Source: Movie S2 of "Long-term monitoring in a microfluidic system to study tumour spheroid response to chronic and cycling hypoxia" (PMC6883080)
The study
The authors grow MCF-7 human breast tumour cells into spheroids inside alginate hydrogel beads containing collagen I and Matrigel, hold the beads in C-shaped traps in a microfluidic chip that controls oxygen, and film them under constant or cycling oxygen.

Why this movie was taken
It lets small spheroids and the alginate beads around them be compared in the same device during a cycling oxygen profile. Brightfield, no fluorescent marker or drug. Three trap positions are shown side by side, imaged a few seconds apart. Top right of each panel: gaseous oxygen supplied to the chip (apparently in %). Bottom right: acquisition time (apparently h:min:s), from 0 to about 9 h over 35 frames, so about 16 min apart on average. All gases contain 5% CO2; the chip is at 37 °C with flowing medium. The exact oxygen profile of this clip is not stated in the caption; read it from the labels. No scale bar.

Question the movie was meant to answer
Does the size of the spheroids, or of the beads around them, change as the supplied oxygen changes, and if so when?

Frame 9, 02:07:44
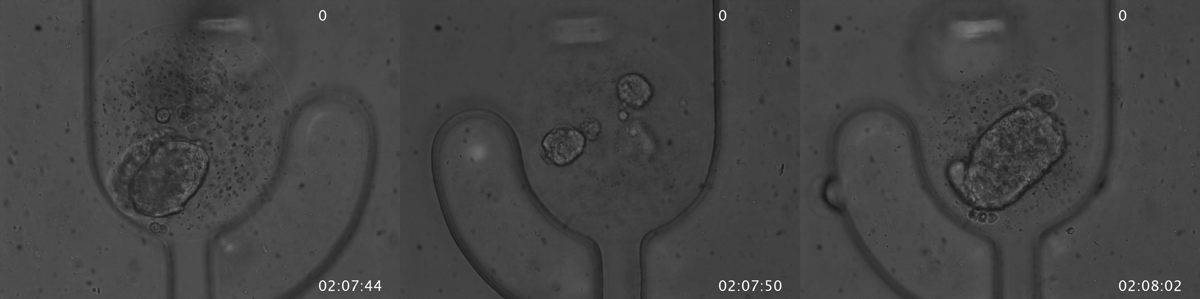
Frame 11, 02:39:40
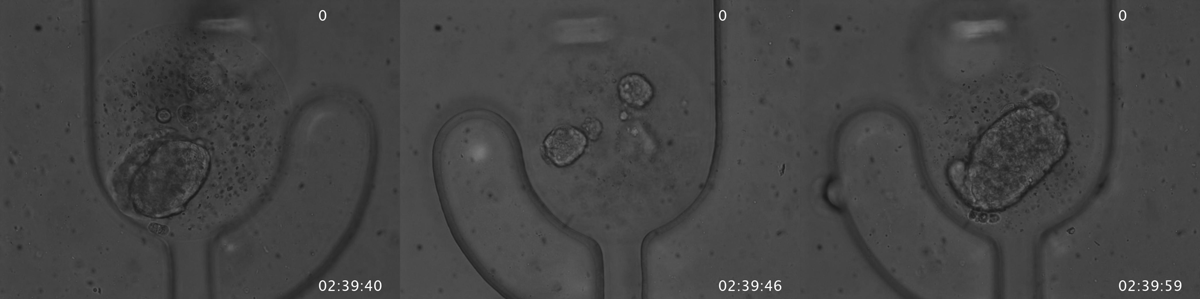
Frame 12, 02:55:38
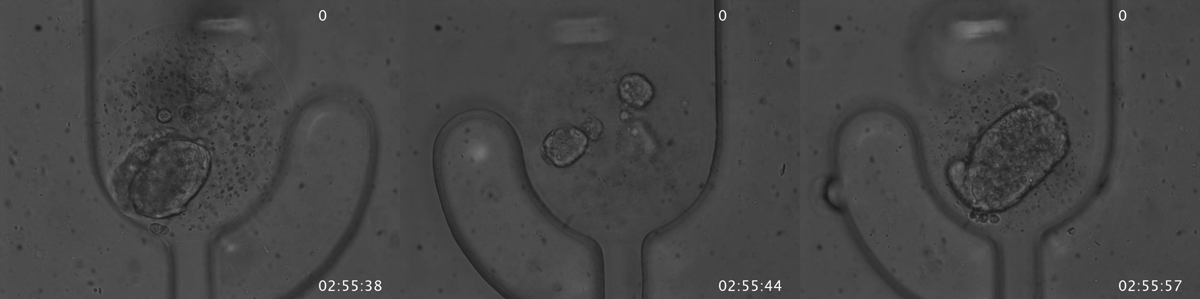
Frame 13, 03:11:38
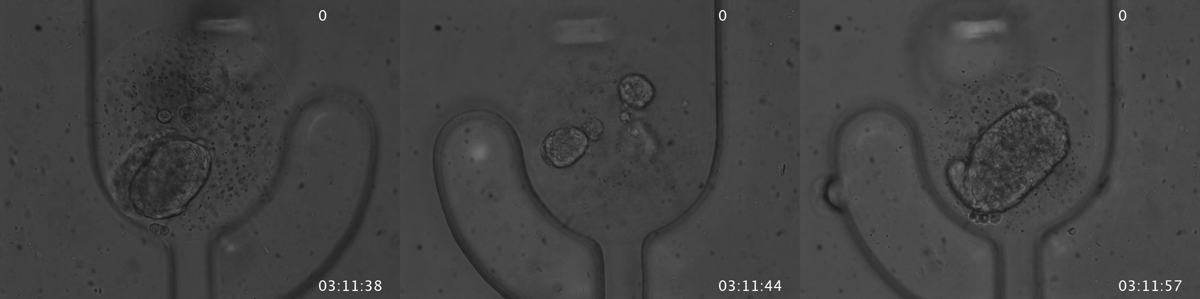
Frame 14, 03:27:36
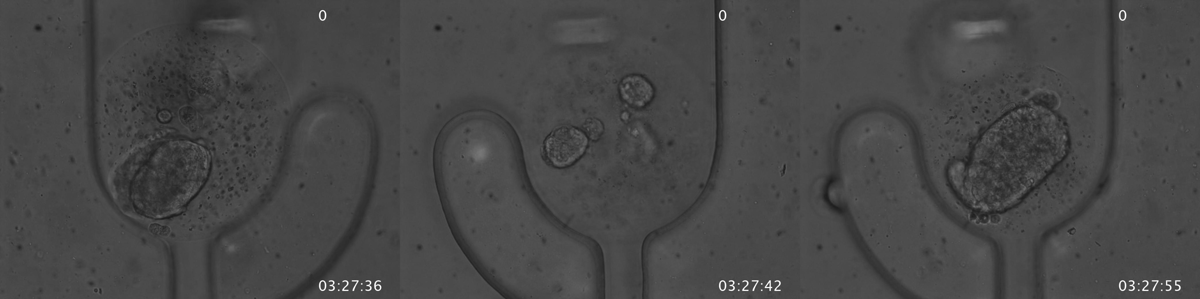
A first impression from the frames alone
Cohesive spheroids swell without supplied oxygen and shrink after it returns, while the bead does not. Seen: by the notes' measurements, after correction for field movement, the elongated spheroid and wall-side mass gain about 20% in area and the cluster about 15-29% depending on outline. The cluster then returns to within about 1% and the elongated spheroid to about 4%. Bead rims move under 1% except locally. No shedding or blebbing is visible. Known: division is not reversible on this time scale. Inference: water follows an ion and lactate load when oxygen-linked ATP falls. A change in cortical tension or intercellular space could give the same outline. One cycle and brightfield only, so depth and mechanism are untested.

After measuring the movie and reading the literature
Tumour cell clusters swell when oxygen is removed
Three of four measured clumps of breast tumour cells in this film grow about 14-42% in outline during four hours without supplied oxygen and then shrink, while their gel beads barely change, which is what the authors made the film to show and already plot.

Tumour cells deprived of oxygen can lose the energy needed to hold their volume. This movie films MCF-7 spheroids in gel beads through one drop from 9.52% oxygen to 0 and back.

The size change is real in 3 of the 4 cell masses I measured. After removing a shared drift of up to 4 px, I traced outlines in every frame and separately measured how far the interior texture stretched. The elongated spheroid reaches 122%, the wall-side mass 114-120%, and the cluster near the trap wall 127-142%. Growth clears the noise 50-80 minutes after the label reads 0, continues briefly after oxygen returns, then reverses. Recovery is less complete than first reported: 105%, 106-113% and 104-110%.

The fourth mass, a round cluster in the same bead as the strongest responder, stays within 0-5% of its start, with at most a weak 2-3% response. It may be dead, quiescent or simply different.

The beads change little. Rims in panels 1 and 2 move by no more than 1.1% in equivalent area. In panel 3 the arc facing the large spheroid is pushed out 3.5% and returns, and nearby gel is compressed by 9% and relaxes. Displacement fades toward the rim, so the spheroid pushes the gel. Trap size stays within 1.3%.

The paper already contains the finding. The caption states it. Fig S2 plots spheroid and bead area for what appears to be this run, peaking near 118% against about 103%. Fig 2 and Movie S1 repeat it over cycles, 4 of 4 plotted spheroids in the movie. The text counts 25 of 28 responders and proposes pump failure, pH change and water channels. Fig 3 argues from membrane-stained slices that cells enlarge without gaps.

Some evidence cuts the other way. Constant 20% controls wander by 15-25% within 10 hours (Fig S1), cells at 20% oxygen also enlarge in Fig 3f, and only 2 of 3 spheroids swelled after a switch from 20% to 0%. Size alone is therefore weak evidence; reversal at the switches and repetition carry it.

The interpretation is partly supported. Cell swelling is the best explanation, on the paper's slices more than on this movie. The ion and lactate route is untested, and true volume was not measured. Five searches found no second report. What is left over is one unequal pair and a mechanical consequence, so I score it low.

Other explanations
1. FOCUS OR DRIFT ARTEFACT. For: ring contrast changes; small field jump near frames 24-26. Against: interior texture expands with the outline, gel is displaced, traps stay within 1.3%, a neighbour stays nearly constant. About 2%.
2. CHIP OR GAS PRESSURE. For: panel 3's rim moves 3.5%. Against: that is local, other rims move 1.1% or less; plotted tank pressure does not match. About 2%.
3. SPONTANEOUS SIZE WANDER unrelated to oxygen. For: Fig S1 controls wander by 15-25%. Against: three masses in three traps rise and reverse together after the switches; cycles repeat in Fig 2 and Movie S1. About 3%.
4. FLATTENING AT CONSTANT VOLUME. For: only projected area is available. Against: growth on free sides in gel; larger cells in slices. About 10%.
5. WIDER SPACES BETWEEN CELLS. For: fine intercellular fluid was not measured. Against: the paper sees no gaps (Fig 3e). About 7%.
6. DIVISION. Against: reversal within hours. Under 1% as main cause; it may add to the residual size.

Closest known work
PMC6883080 (opened; the source): same cells, same movie, same effect, same bead control. Left over beyond it: one within-bead comparison of two clusters, and local gel strain. PMC4970491 (opened by keyword): review of oxygen-sensitive Na,K-ATPase; my search for swelling and spheroid terms returned only reference-list entries, so it supplies mechanism background only. PMC10471688 (abstract opening only): chloride entry and volume increase in hypoxic neurons; different cells. Five searches found no other report of spheroids swelling reversibly with cycling oxygen; the search covers titles and abstracts of open papers only.

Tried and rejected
Drift, focus and pressure rejected as main cause. Affine tracking of the small cell beside the cluster rose to 112% at the end without following oxygen; it is blurred and overlapped, so not used as evidence either way. The cluster's outer-edge trace has baseline SD 2.6% because a side flap enters and leaves the outline. One wall-side outer-edge value (frame 29, 102%) is an evident tracing slip. Optical-flow vectors near printed labels are false. Automatic bead circles fit only partial arcs. An earlier statement that the round cluster does not follow oxygen was too strong: it may follow it weakly.

